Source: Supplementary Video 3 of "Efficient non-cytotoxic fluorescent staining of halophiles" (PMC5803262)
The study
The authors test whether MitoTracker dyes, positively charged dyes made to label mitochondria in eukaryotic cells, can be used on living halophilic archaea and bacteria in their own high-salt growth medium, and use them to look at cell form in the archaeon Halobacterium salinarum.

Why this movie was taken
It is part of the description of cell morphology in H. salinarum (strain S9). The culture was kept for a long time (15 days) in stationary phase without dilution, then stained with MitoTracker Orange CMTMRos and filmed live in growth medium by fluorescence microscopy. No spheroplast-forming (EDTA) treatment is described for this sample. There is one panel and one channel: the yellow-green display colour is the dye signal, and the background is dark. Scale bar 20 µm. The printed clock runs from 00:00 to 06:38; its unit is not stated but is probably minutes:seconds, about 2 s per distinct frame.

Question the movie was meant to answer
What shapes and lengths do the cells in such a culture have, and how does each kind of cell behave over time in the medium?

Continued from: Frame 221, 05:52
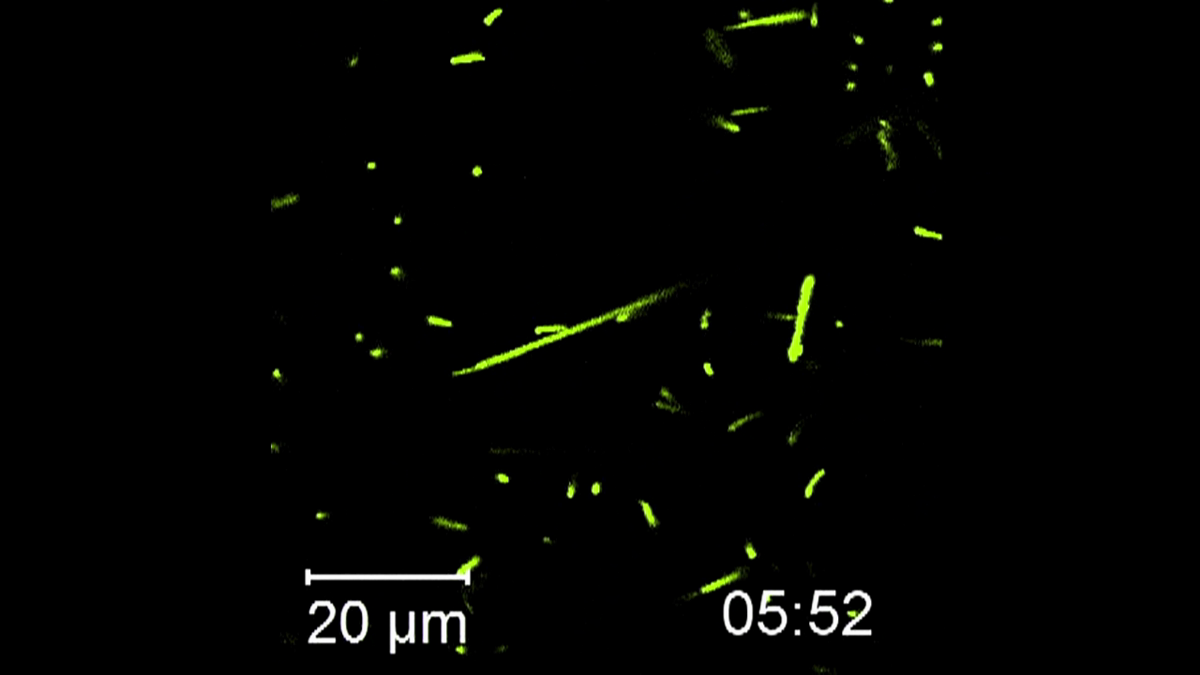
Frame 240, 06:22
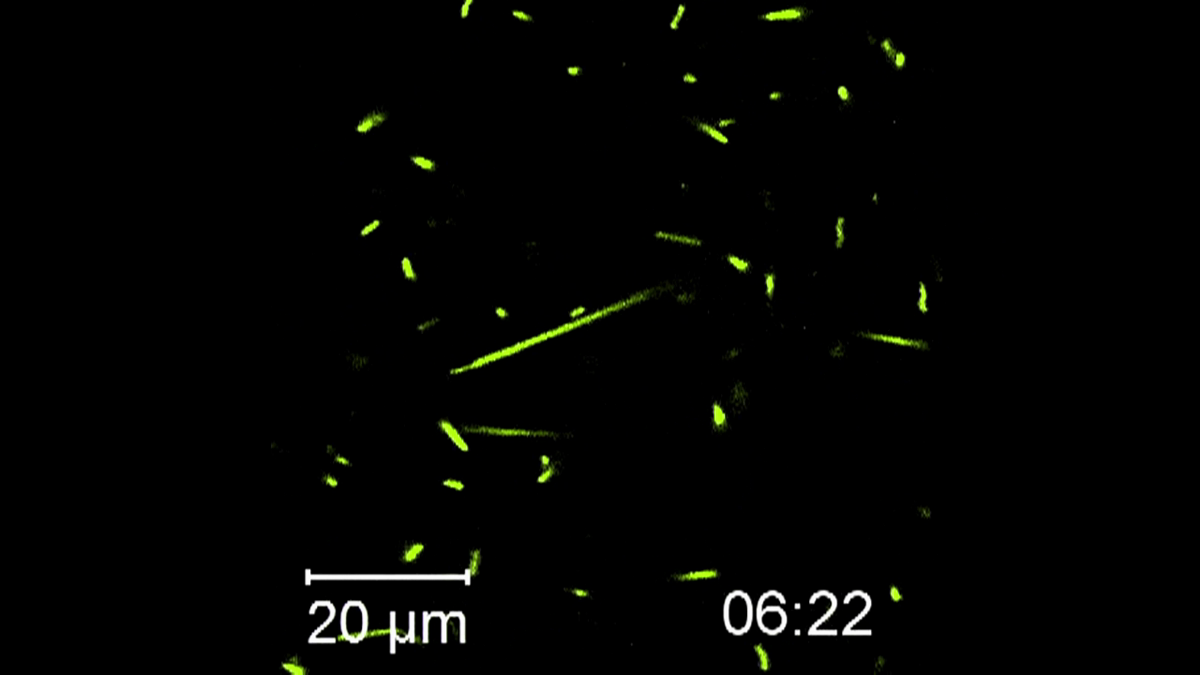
The side cluster's roughly 10 µm cell loses its restraint, or at least its place in focus. After rocking slightly until 06:00, it turns about 45–50° by 06:16 while its centre drifts about 3 µm, and by 06:22 it is no longer visible there. I should therefore soften the fixed mid-body pivot: a loose attachment or none fits better, with thermal motion, archaella or local stirring driving the turn. As it dims, its bulbous end and opposite portion stay bright on either side of a fainter stretch. Simple tilting doesn't readily explain this, so an attached or overlapping short cell becomes more plausible.

The anchored rod beyond the long filament's far end now holds a partner: a short rod stays at its sharp end as a V until 06:08, shortening in view as it tilts, and a stub is there again from 06:14. Contact lasting some 16 s suggests weak adhesion at the anchored end, although the stub may be a different cell.

Below the 37 µm filament, the thin cell levels at 05:56, showing about 18 µm, then partly fades and returns in place. A short rod repeatedly appears within a few micrometres of its near end, consistent with a loose tether if it is the same rod.

The long filament keeps its heading as its far end fades. The rod lingering there appears to shift several micrometres outward, arguing against fixed attachment.

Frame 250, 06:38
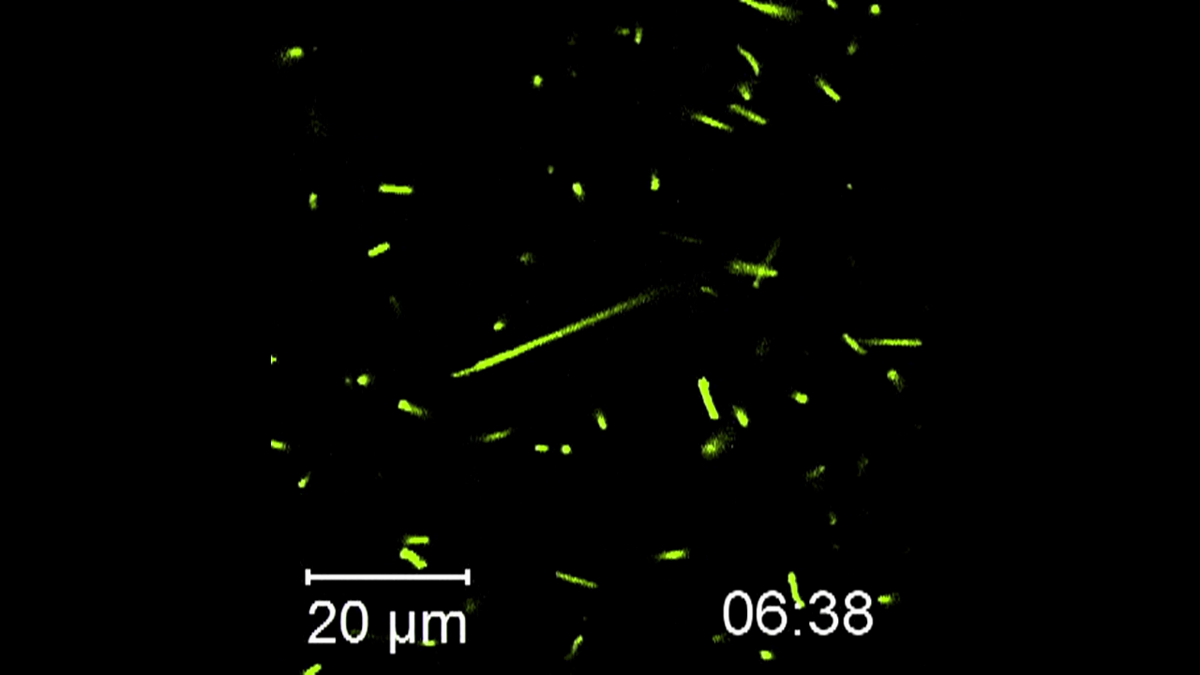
The thin cell below the 37 µm filament tips steeply through focus, so a long form can pass for a short rod. Its visible part shrinks from roughly 13–17 µm to about 4–5 µm while it turns some 15–20° in place, as slow thermal rotation would allow. The rod at its near end fades by 06:26 and is then gone, which weakens my loose-tether claim.

Just below, two compact bodies repeatedly join and part within 2–3 µm. They are separate at 06:26, one bent outline at 06:30–06:34, then 3 µm apart. This isn't one-way division; weak adhesion is likely, or one bent cell partly out of focus. Elsewhere, a star-like outline at 06:30–06:32 resolves into separate rods, another contact mimicking branching.

Two rods beyond the long filament's far end keep their sites, supporting anchorage. The filament keeps its heading and narrow tip. Throughout the movie it has shown no clear growth, division or swimming, whereas the 15 µm cell probably swam: elongation alone doesn't settle motility.

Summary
*H. salinarum* cells share one envelope but differ widely in length and mobility. MitoTracker retained throughout suggests the cells were energised when stained, though it doesn't report their present potential. At 00:00, short rods of mostly 1.5–5 µm surround a roughly 37 µm filament and a second of at least 23 µm. Short cells change places and move in depth throughout; those that can be followed take steps of about 1 µm in 2 s, close to my estimate for thermal motion, so fast swimmers are probably a minority. A rigid 15 µm cell rocks until 01:42, then travels some 50 µm along its axis by 02:38, mostly at 0.6–1.6 µm/s. This is probably archaellar swimming, since short cells drift less than 0.1 µm/s on average meanwhile. It leaves by 03:00. The 37 µm filament swings through only about 8°, tilting through focus but showing no clear growth or division. Other long cells turn in place, including a 10 µm one that rotates and loses its place by 06:22. Cells meet in Vs and branch-like outlines that usually separate, so these are mostly contacts, not branching.

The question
The movie answers partly. Shapes are clear: straight rods, compact bodies of 1–1.5 µm (some probably rods seen end-on), and stiff long cells of 10–18 µm, above 23 µm and about 37 µm (00:00, 01:42, 03:24, 05:56). The authors describe most cells as about 9 µm and very mobile; most outlines here are shorter, partly because rods tilt out of the focal plane. True branching isn't established. Behaviour varies within length classes: short cells mostly move about, but some stay fixed; the longest stay nearly still; one 15 µm cell travels (01:42–03:00), while similar ones only turn. Depth and crossings obscure lengths and identities, so proportions aren't reliable. There is no younger culture for comparison, and too little time to see how long forms arise or whether they divide.

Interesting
1. A 15 µm cell probably swims while some shorter ones don't, so elongation need not abolish motility. Confidence: high for directed travel, moderate for archaella. Test: label archaella, track in three dimensions, and compare an archaellum-deficient mutant and beads.

2. A rod beyond the 37 µm filament's far end keeps one sharp end within about 1 µm and the same tilt from 00:00 to 06:38, and short rods repeatedly join that end (02:56–03:04, 05:52–06:08). It may be anchored to the glass by one pole; in strain R1, pili are crucial for surface adhesion (PMC4292770). Confidence: high for restraint, low for mechanism. Test: gentle flow, coated glass and pilus mutants.

3. The 37 µm filament has a narrow tip but no evident septa, suggesting growth without division. In the study's bleaching movie, bleaching one end of another giant rod dims it along its length more than its neighbours, as one shared interior would. Here the narrow tip stays within about 1 µm along its axis, where free diffusion would typically allow about 5 µm, and the filament swings mostly about its far end, so it is probably held, perhaps there. Confidence: moderate for one cell and for restraint, low for its cause. Test: image DNA, envelope and FtsZ, then dilute into fresh medium and watch for division.

